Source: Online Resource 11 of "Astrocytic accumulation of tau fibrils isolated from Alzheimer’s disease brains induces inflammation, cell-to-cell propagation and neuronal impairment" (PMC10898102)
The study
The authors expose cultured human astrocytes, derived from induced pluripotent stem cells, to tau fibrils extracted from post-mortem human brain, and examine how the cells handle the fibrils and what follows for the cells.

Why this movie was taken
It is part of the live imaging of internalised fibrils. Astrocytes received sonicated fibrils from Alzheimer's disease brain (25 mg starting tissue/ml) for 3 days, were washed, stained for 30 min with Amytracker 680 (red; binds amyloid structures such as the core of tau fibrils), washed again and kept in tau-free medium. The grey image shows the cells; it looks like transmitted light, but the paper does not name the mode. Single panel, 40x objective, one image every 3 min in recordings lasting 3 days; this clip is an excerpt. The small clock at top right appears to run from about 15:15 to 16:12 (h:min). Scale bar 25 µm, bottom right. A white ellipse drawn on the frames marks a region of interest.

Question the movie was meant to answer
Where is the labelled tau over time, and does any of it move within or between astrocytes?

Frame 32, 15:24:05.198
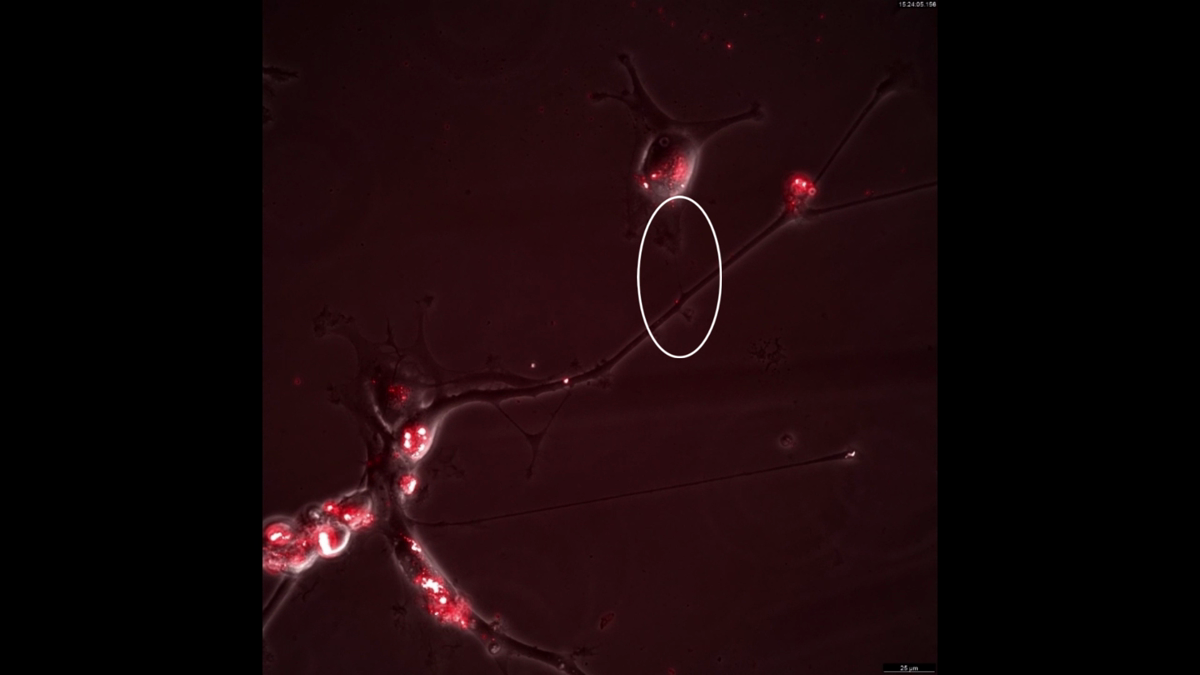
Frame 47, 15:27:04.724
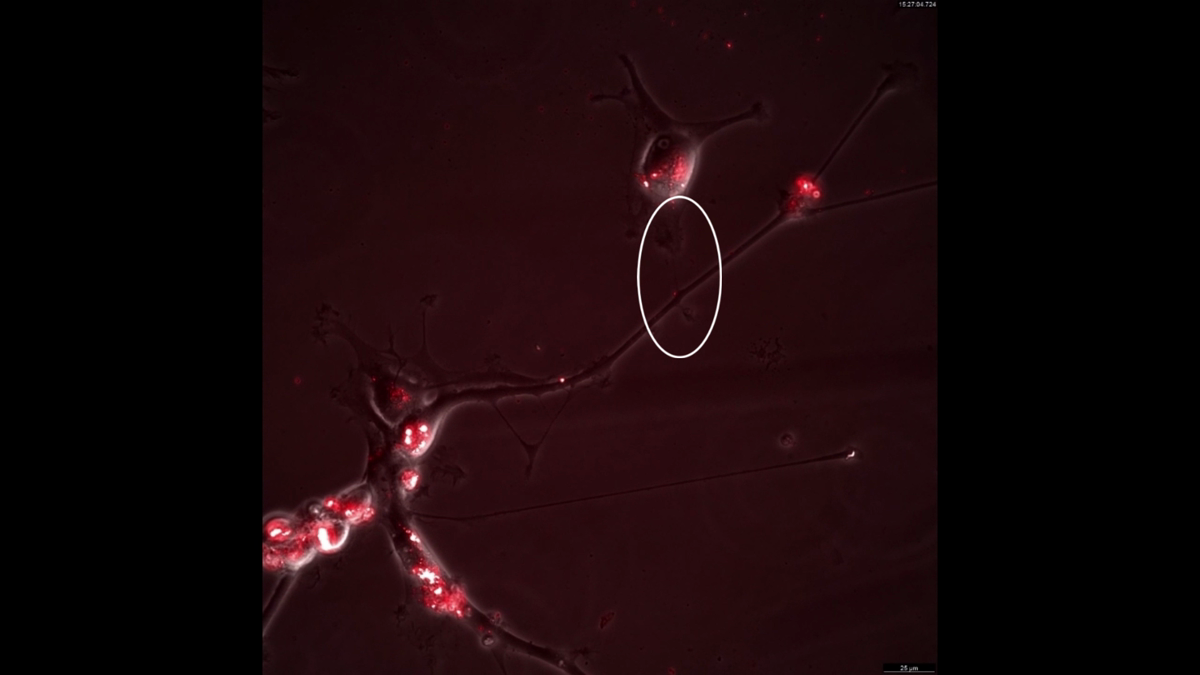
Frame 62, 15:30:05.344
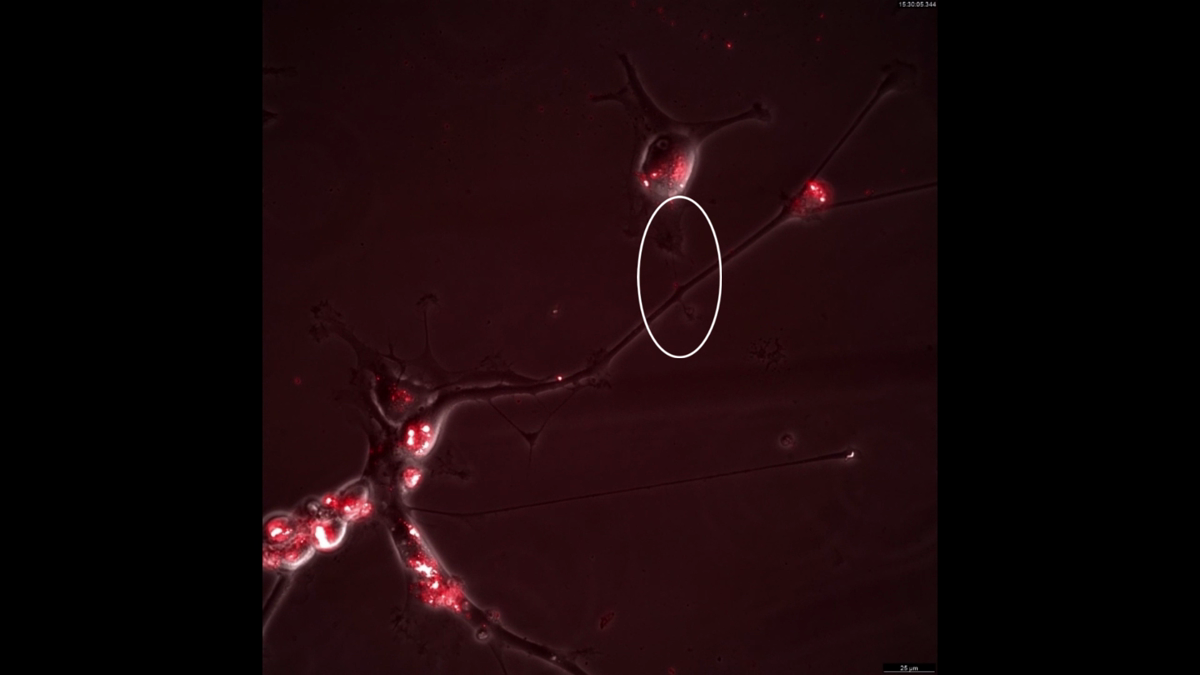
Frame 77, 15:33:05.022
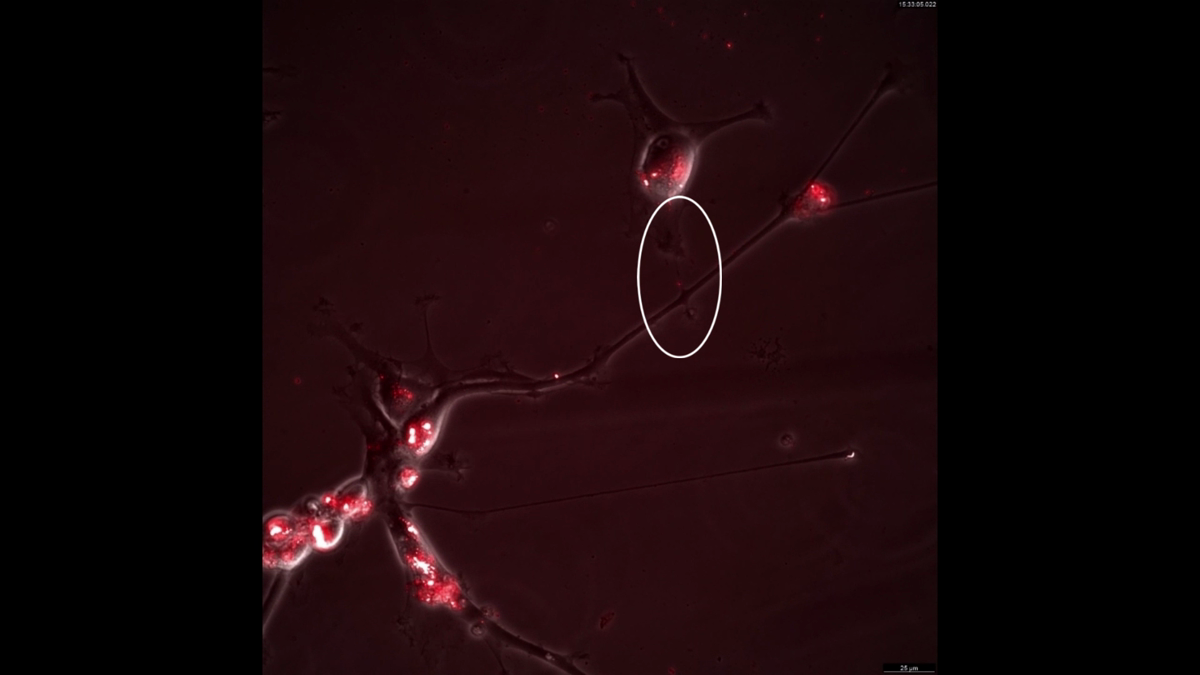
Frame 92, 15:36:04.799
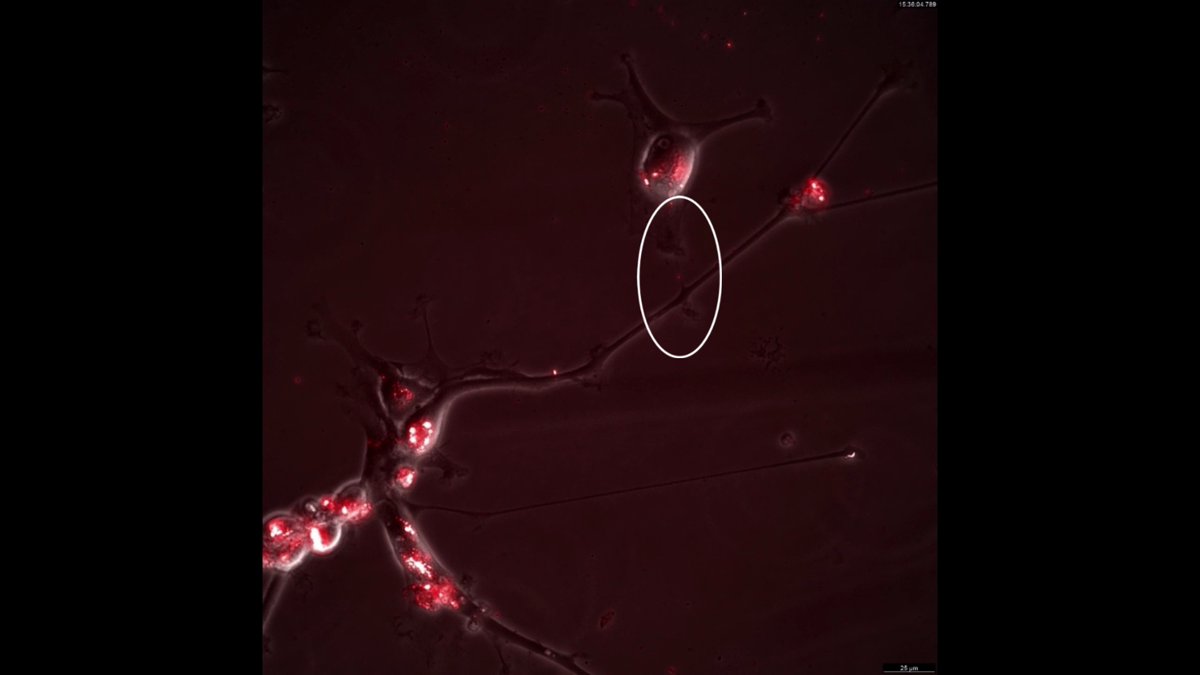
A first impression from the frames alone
One amyloid punctum changes cell territory along a thread that exists before it leaves and remains after it arrives. Frames: the faint punctum is on the long process at first, at the thread base at 15:27, out on the thread from 15:30, at the sheet edge by 15:48 and inside the sheet outline by 15:57. Its small successive steps support one particle. The thread is attached at both ends before and after, so a retracting free end is not the carrier. Established knowledge: tau transfer between human astrocytes through nanotube-like threads has been reported. Inference: this is a handover of material. Whether the punctum starts or ends inside a cell is not shown.

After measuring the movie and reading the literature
Tau speck travels a thread between two astrocytes
In one event in one movie, a glowing speck of Alzheimer tau moves from an astrocyte's arm along an already existing thin thread to the edge of a neighbouring astrocyte in about half an hour; the authors show this same event themselves, and the images cannot tell whether the speck is inside the thread or on its outside.

What cannot be shown comes first: no membrane label, z-stack, quencher, control movie or second event exists here, so transfer from the inside of one cell to the inside of another is untested. Everything below rests on one punctum, one thread and one movie.

The upper astrocyte's ragged lower sheet is joined by a hair-thin thread to a long process of another cell. After collapsing repeated frames to one image per three minutes, one red peak stands 19-34 SD above noise at 19 of 19 tracked time points, with no rival above 7.4 SD in the corridor; brightness and width stay steady and steps are at most 8.2 px. The punctum is at the process edge until 15:24, at the thread base at 15:27, on the thread from 15:30, at the sheet edge at 15:48, within the sheet outline by 15:57, then nearly stops. Neighbouring debris does not drift. The thread is there before and after, so a retracting free end did not carry it. The first reader's observation is confirmed.

It is also the authors' own result. Figure 3 and the Online Resource 11 strip follow this same punctum and call it tunneling-nanotube transfer. The same group published equivalent transfer of synthetic tau and alpha-synuclein between human astrocytes. Nothing of the observation is left as new.

Inside or outside the thread? The punctum reads 3.5-5.5 px from the donor core and 1.4-2.8 px beside the thread line, and moves about 1.1 um/min, the low end of actin flow that carries particles on the outside of filopodia. Three checks went against using this as evidence. Colour channels can differ by up to about 1 px; a second punctum on the process has the same rim reading; no punctum in the core served as positive case. In the authors' sharper strip the speck looks on or against the thread. I therefore leave it open: inside about 45%, outer surface about 35%. The actin z-stack in the supplements is of other cells and holds no tau.

Two small points on the published panels, both by eye: their labels imply 18 minutes, while the movie clock gives 21-24 minutes for Figure 3 and about 30 for the strip; and in this clip the speck stops in the peripheral sheet, not the cell body.

Verdict: real, ordinary for this paper, low interest; 'handover' is right in projection and unproven across membranes.

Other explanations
1. Outer-surface riding on a filopodium or retraction fibre, about 35%. For: rim position, lateral offset 1.4-2.8 px at 5 of 5 times; pace near the low end of the 1-5 um/min actin flow quoted in PMC2518865, below its virus mean of 2.2 +/- 0.8; one weak dark bead moves y 278 to 259 while the punctum goes 293 to 270 (n=1). Against: channel shift of up to about 1 px, same rim value in a second punctum, sharper strip shows it on or against the thread, bead peaks are barely above background peaks.
2. Retracting free end as carrier, below 5%: thread spans the gap before and after.
3. Different puncta swapped, below 3%: one peak, stable signal, small steps.
4. Floating debris or stage drift, below 3%.
5. Fold or fibre on the dish, below 5%: thread moves with process and sheet while debris is static.

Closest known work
Nearest: PMC10898102 (source, opened), the identical event. Nothing of the reported observation is left as new; only the finer timing and the open inside/outside question are added.
PMC10276914 (opened): same group; Cy3-labelled synthetic tau fibrils in TNTs between human astrocytes; differs in cargo and includes donor/acceptor co-culture.
PMC5719970 (opened): alpha-synuclein passes between human astrocytes by TNT-like threads, seen in actin-labelled TNTs, reduced by latrunculin B with a stated caveat.
PMC2518865 (opened): virus particles move on the outside of filopodia and retraction fibres with actin flow; other cargo and cell; the main rival's mechanism.
PMC5096005 and PMC8527836 (abstracts only): tau between neurons, alpha-synuclein between microglia. Searches for amyloid carried outside astrocyte threads found no direct match; limited search.

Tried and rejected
Swapped puncta, drift and retracting end. Process kink as a pulling readout: deviation 1.8-7.4 px but its maximum often lay near the ends of the fitted line, no claim. Thread kymograph: too noisy, one weak bead. Rim position as proof of an outside location: failed its control, because a second punctum reads the same at 13 listed time points and no punctum was found in the core as a positive case. Grey spot coincides with red within 0.6 px at 8 of 9 times, which may partly be colour bleed in the merged file. Panel-to-clock matching is by eye, because the figure files are not in the sandbox.

